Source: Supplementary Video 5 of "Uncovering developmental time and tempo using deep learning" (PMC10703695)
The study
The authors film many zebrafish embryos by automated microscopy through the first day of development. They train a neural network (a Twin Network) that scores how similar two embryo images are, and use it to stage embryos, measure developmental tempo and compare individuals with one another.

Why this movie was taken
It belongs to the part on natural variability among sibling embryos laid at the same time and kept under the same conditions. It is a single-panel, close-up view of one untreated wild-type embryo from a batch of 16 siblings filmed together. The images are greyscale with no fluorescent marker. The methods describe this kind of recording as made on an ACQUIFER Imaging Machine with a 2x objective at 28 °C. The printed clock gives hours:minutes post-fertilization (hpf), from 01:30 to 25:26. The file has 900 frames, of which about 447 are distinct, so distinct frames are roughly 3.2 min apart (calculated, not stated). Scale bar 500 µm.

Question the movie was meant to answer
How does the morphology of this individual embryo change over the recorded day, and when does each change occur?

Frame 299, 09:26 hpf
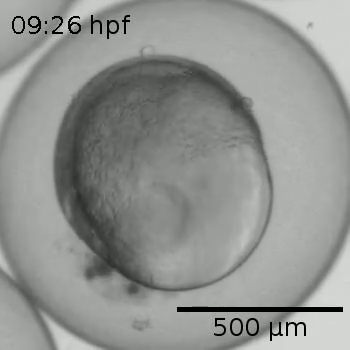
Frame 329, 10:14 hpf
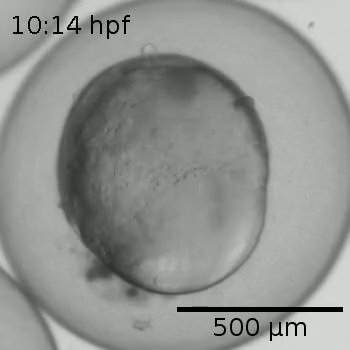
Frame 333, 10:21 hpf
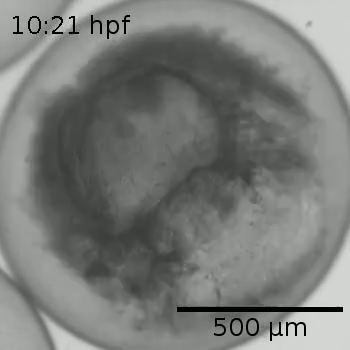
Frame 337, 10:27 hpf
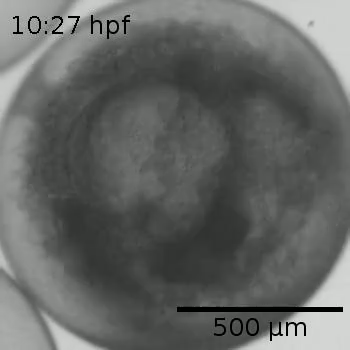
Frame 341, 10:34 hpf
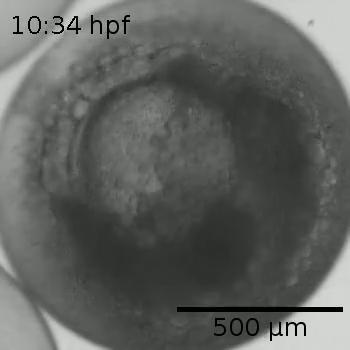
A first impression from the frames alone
Localised waist becomes a cleft and the yolk cell bursts within minutes. Seen: a shallow indentation stands at the margin from about 09:01-09:26 and moves vegetally. The embryo is intact at 10:14, cleft and leaking at 10:18, and collapsed at 10:21. The remnant is cut off along a nearly straight edge where the margin had been. Inference: the burst occurs at or next to the contractile margin, fitting actomyosin constriction of a ring that lags near a wide circumference. A weak membrane from failed cleavage is the alternative. Established: abrupt marginal constriction bursts the yolk cell in betty boop mutants, but at 50% epiboly; here failure comes late, in a wild-type embryo.

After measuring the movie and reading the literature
Lagging zebrafish embryo bursts near its blastoderm edge
One malformed embryo (1 of 16 siblings), whose cells were still only part-way over the yolk when the others had finished, split in two near the cell-yolk border and spilled its contents within about three minutes, with only a one-pixel dent there beforehand.

What cannot be tested comes first. One embryo filmed in brightfield every 3.2 min cannot show whether the margin constricted before the yolk cell tore, nor how tense or weak either was. The cause is therefore open.

The collapse itself is real, in 1 of 16 siblings. The outline is steady until 10:14. At 10:18 there are two lobes, a dark cleft and pale fluid outside both flanks; by 10:24 the embryo has disintegrated. The wide-field movie shows the same event while 0 of 15 siblings burst in the frames viewed. The cleft lies near the last visible margin but about 40-75 um to its vegetal side, so 'next to the margin' is fair and 'at the margin' is not proven.

The run-up is weaker than first described. The moving waist is a flattening, 2-3.4 um deep, about one pixel; it travels some 240 um vegetally without clearly deepening. The cleft appears complete within one interval. The remnant's edge changes angle over later hours and is no reliable imprint of the margin. The embryo does elongate, aspect ratio 1.06 to 1.15, and stands apart from 15 siblings at about 09:00-09:30. By 10:02, however, siblings forming tail buds reach 1.135 against its 1.149, and viewing angles differ.

The embryo was abnormal long before. Blastomeres were flattened and protruding from the first frames, the blastoderm was patchy, and dark cells were shed near the lower-left end of the later cleft. It was far from closing when siblings had tail buds.

Contraction of a lagging ring fits but I put it at 30%. A weak membrane or margin is at least as likely, and a tear elsewhere followed by recoil is possible. Of 9 zebrafish dying at 22 C, at least 2 also become two-lobed as they burst, so that form is not specific. Yolk-specific rab5ab knockdown gives delay, elongation, constriction ahead of the margin and, at high dose, bursting, with reduced tension. That is nearer than betty boop, which constricts strongly and bursts at 50% epiboly.

The source paper says the embryo is atypical and dissociates at about 10 h 20 min, and treats such embryos as outliers of a similarity score; I found no account of how it fails. What remains new is small: a single spontaneous, later instance of a known kind of failure. Filming several lagging wild-type embryos at seconds resolution would decide it; a first leak away from the margin, or before any constriction, would refute the contractile reading.

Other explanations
1) Weak yolk membrane or margin from defective early cleavage or poor blastoderm attachment, failing under ordinary tension: about 40%. For: abnormal cleavage; dark cells shed beside the lower-left end of the later cleft. Against: plumes on both flanks suggest a wide failure, though 3 min is long enough for spreading. Untested.
2) Rupture elsewhere (lower left or hidden face), then pressure loss and recoil, the cleft being secondary: about 25%. For: the animal lobe shrinks between 329 and 331; two-lobed forms in cold-killed embryos. Against: dark material concentrated along the cleft. Untested.
3) Non-specific osmotic or necrotic death: about 5%. Against: steady outline and texture until 10:14.
4) Imaging artefact: excluded by Video 4.

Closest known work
Nearest: PMC8585776 (opened), yolk-specific rab5ab knockdown. Medium dose stays at 60% epiboly when controls close, elongates animal-wards; arrest goes with a constriction of the yolk surface ahead of the margin; high dose never passes 50% and bursts (n = 36). Same: delay, elongation, constriction by the margin, burst. Differs: induced, bursts earlier, tension shown to be reduced.
PMC2652113 (opened): maternal betty boop/mapkapk2 mutants constrict at the margin and burst. Differs: at 50% epiboly, 100% penetrant, strong visible constriction, apparently normal until then (apart from shimmying).
PMC12912265 (opened): MZcamsap2a, elongated, delayed, lower ring tension, complete epiboly.
PMC4632309 (opened): nrz loss, calcium release, premature ring contraction, cells detach from the yolk.
PMC8248263 (opened): syne2b mutants, blastoderm disintegrates during epiboly.
PMC12132318 (opened): dchs mutants, impaired cleavage and delayed epiboly, a few die before 10 hpf.
PMC10912589 (opened): vgll4a, delayed epiboly.
Left as new: only that it happened spontaneously, and later, in one untreated wild-type embryo.

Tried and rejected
First contour run (scale bar captured) discarded. Deepening of the waist: not found. Stable straight remnant edge: not found. Elongation as a late-stage marker: fails at 10:02, when siblings overlap. Splice or focus artefact: excluded. The automatic time of collapse for the 22 C embryos was not used as evidence: one of the nine largest drops (C, frames 46-52) is clearly not its collapse; collapse was judged by eye. The 22 C deaths are not a matched control (temperature, stage, 6 min between frames). Seven searches found no spontaneous wild-type late marginal burst, openly available titles and abstracts only.

